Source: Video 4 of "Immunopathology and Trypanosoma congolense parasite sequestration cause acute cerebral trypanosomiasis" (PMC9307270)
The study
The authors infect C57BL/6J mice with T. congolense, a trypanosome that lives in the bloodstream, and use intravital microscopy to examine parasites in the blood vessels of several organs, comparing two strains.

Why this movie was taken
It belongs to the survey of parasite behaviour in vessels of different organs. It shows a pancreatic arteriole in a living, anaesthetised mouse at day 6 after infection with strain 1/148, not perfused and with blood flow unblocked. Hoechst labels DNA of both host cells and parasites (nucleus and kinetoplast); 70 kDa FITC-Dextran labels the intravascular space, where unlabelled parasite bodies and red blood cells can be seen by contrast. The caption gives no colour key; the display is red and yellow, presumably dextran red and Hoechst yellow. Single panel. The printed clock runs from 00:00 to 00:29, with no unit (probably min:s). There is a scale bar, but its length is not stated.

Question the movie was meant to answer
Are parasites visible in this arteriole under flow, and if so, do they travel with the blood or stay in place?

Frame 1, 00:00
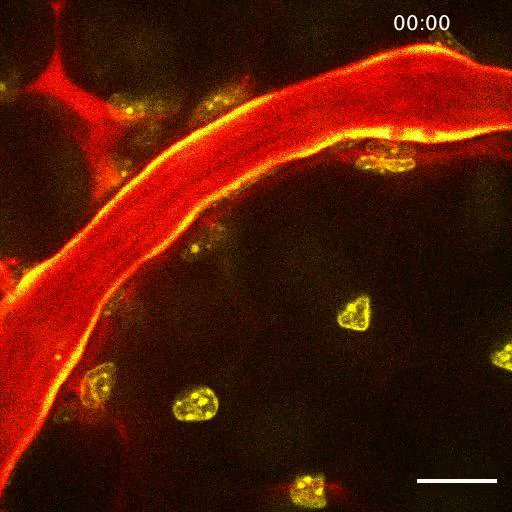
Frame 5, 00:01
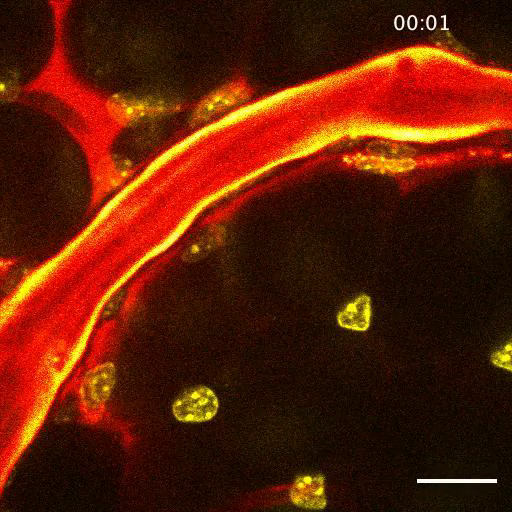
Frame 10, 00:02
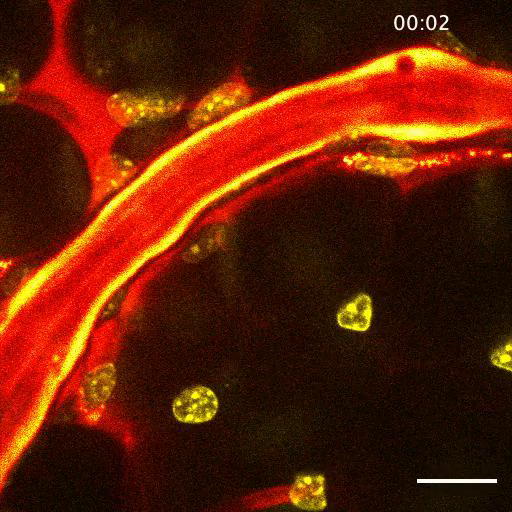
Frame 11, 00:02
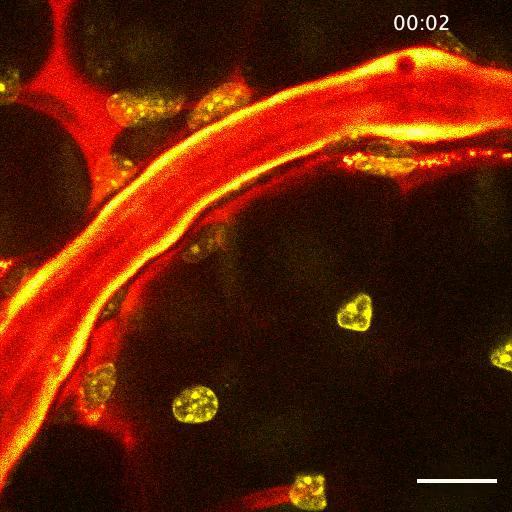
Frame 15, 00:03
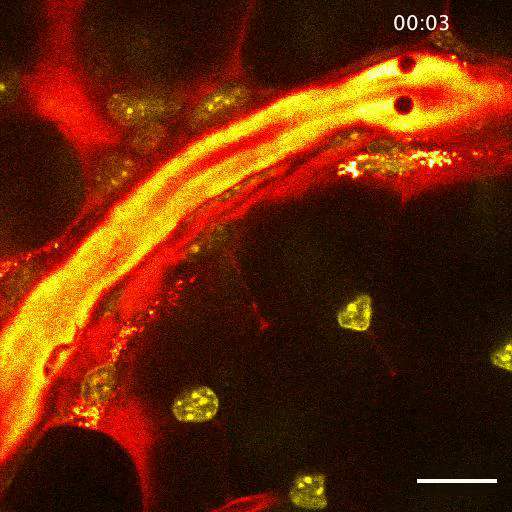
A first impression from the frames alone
A compact DNA spot with a softer partner stays in the stream but shifts along the wall between similar sections. Frames: a compact Hoechst spot with a fainter partner lies in the lumen at 00:00. A similar pair is seen at 00:16-00:23, and at 00:20, in a similar section, it sits a few spot widths farther along the vessel while nearby host nuclei have hardly moved. Between consecutive scans it shifts by about half a spot or less. Inference: this is retention with slow movement, as expected of a kinetoplast and nucleus in a wall-held cell that flexes, creeps or re-attaches. It is separate evidence from the dark body, because the pair and the body are seen at different depths. Slow displacement of an attached bloodstream parasite would bear on whether attachment is permanent or shifting.

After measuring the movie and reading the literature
A wall-held trypanosome's DNA shifts along the wall
In one parasite held at the wall of a pancreatic arteriole, the two DNA spots shift along the wall, mostly because the free part of the body bends and stretches, which the authors already describe; whether the attachment itself also slips slightly is not settled.

First, what came out against a simple story. I tested whether the wall-side end of this parasite stays still. It moves less than the free end in every subset, but in the nine scans with the longest visible bodies it too shifts, by 3.8 px (p=0.016). With all twelve usable scans the shift is 3.2 px and not significant (p=0.29). A small slip is therefore neither shown nor excluded.

What is seen is one parasite in one movie of 30 separate scans. Trypanosomes carry a compact kinetoplast and a larger nucleus, and a pair of that kind lies in the lumen of this pancreatic arteriole. The compact spot was fitted well in 11 scans. Between the first scan and its best depth match it moved 20.9 px along the wall and 1.8 px across; the partner moved 17.0 px along. Host nuclei and the wall moved 1 px or less. The spot has the colour of labelled DNA, not dextran. So the reader's observation holds, though steps between late scans reach a whole spot width rather than half.

The reader took the pair as evidence separate from the slender dark body. It is not. By eye the bright spot lies inside the body in several scans; a strict automatic test agrees clearly in 2 of 13. Pair and body are most simply one cell seen at different focus.

The body changes shape from scan to scan, and its free end advances 9.4 px along the wall (p=0.006, twelve scans). The spot lies near that end. I infer a cell held by its front, flagellar end, with the rear bending and stretching. The contact itself is not resolved, the cause of the movement (beating or flow) is untested, and the held end was out of plane when the spots were measured best.

In Video 7, three bodies stay at one wall of a brain vessel and swing. My measurement there is crude and does not show a fixed point along the vessel. In Videos 3, 5 and 6 no single cell was tracked.

The source paper already describes this: sequestered parasites move body and flagellum while staying attached, often by the distal flagellum, and it defines a class with a shifting attachment point. Figure 2H gives adhesion times of hours. Figure 1 and its supplement show stills and loads, not tracks. Flagellar-tip contact is also known in bovine microvessels; a fish trypanosome anchors by the other end or crawls.

Verdict: a real shift in one cell, of a kind already reported. It does not settle whether attachment is fixed or shifting.

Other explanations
1. Bending plus a small slip or re-attachment of the wall-held end. For: 3.8 px shift, p=0.016, in the 9 longest-body scans. Against: not significant in 12 or 10 scans; depth differs between scans and can change the visible end. Likelihood 0.13 as a real slip.
2. Two parasites using the same site in turn. Against: body, pair and body again lie at the same stretch. For: scans 70 and 75 show neither clearly, so identity is inferred. Likelihood 0.05.
3. Drift or focus for the whole shift. Against: nuclei and wall within 1 px in depth-matched scans, and the spot is point-like. Likelihood 0.01.
4. Dextran granule or host chromocentre. Against: DNA-like colour, and a position inside the lumen away from any host nucleus. Likelihood 0.01.

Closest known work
PMC9307270 (source, opened in passages): nearest. Same: wall-held T. congolense moving body and flagellum locally, with a class for shifting attachment. Left as new: only the coordinates of one cell's DNA spots.
PMC11865532 (opened, passages): same parasite strains, flagellum tip close to endothelium in bovine microvessels; intravital sorting by displacement. No DNA-spot track in passages read.
PMC6759355 (opened, passages): T. carassii in zebrafish veins anchors by its posterior end or crawls along the wall; other species, opposite polarity.
PMC4752354 (opened, passages): T. congolense swimming free; no wall tether.
PMC10919850: seen in search only.

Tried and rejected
Drift, wall motion and dextran label as causes of the spot shift. The reader's 'separate evidence' claim. Apparent 16-20 px nuclear shifts in a check are registration failures after focus change. Segmentations of scans 20, 25, 50, 55, 65 were dropped as wrong objects or fragments.
My own first claims, now narrowed: that the held end moved only about 1 px (scan 120 had been left out), and that Video 7 bodies have a measured fixed anchor. In Video 7 the upper-right end has SD 5.7, 6.8, 8.9 px along x for the three bodies, against 11.1, 5.3, 7.9 px for the other end, so it is not clearly steadier along the vessel; it is steadier across it (2.0, 2.9, 3.2 against 6.7, 5.7, 5.3 px). Boxes and segmentation were crude, and body R includes at least one wrong fragment.

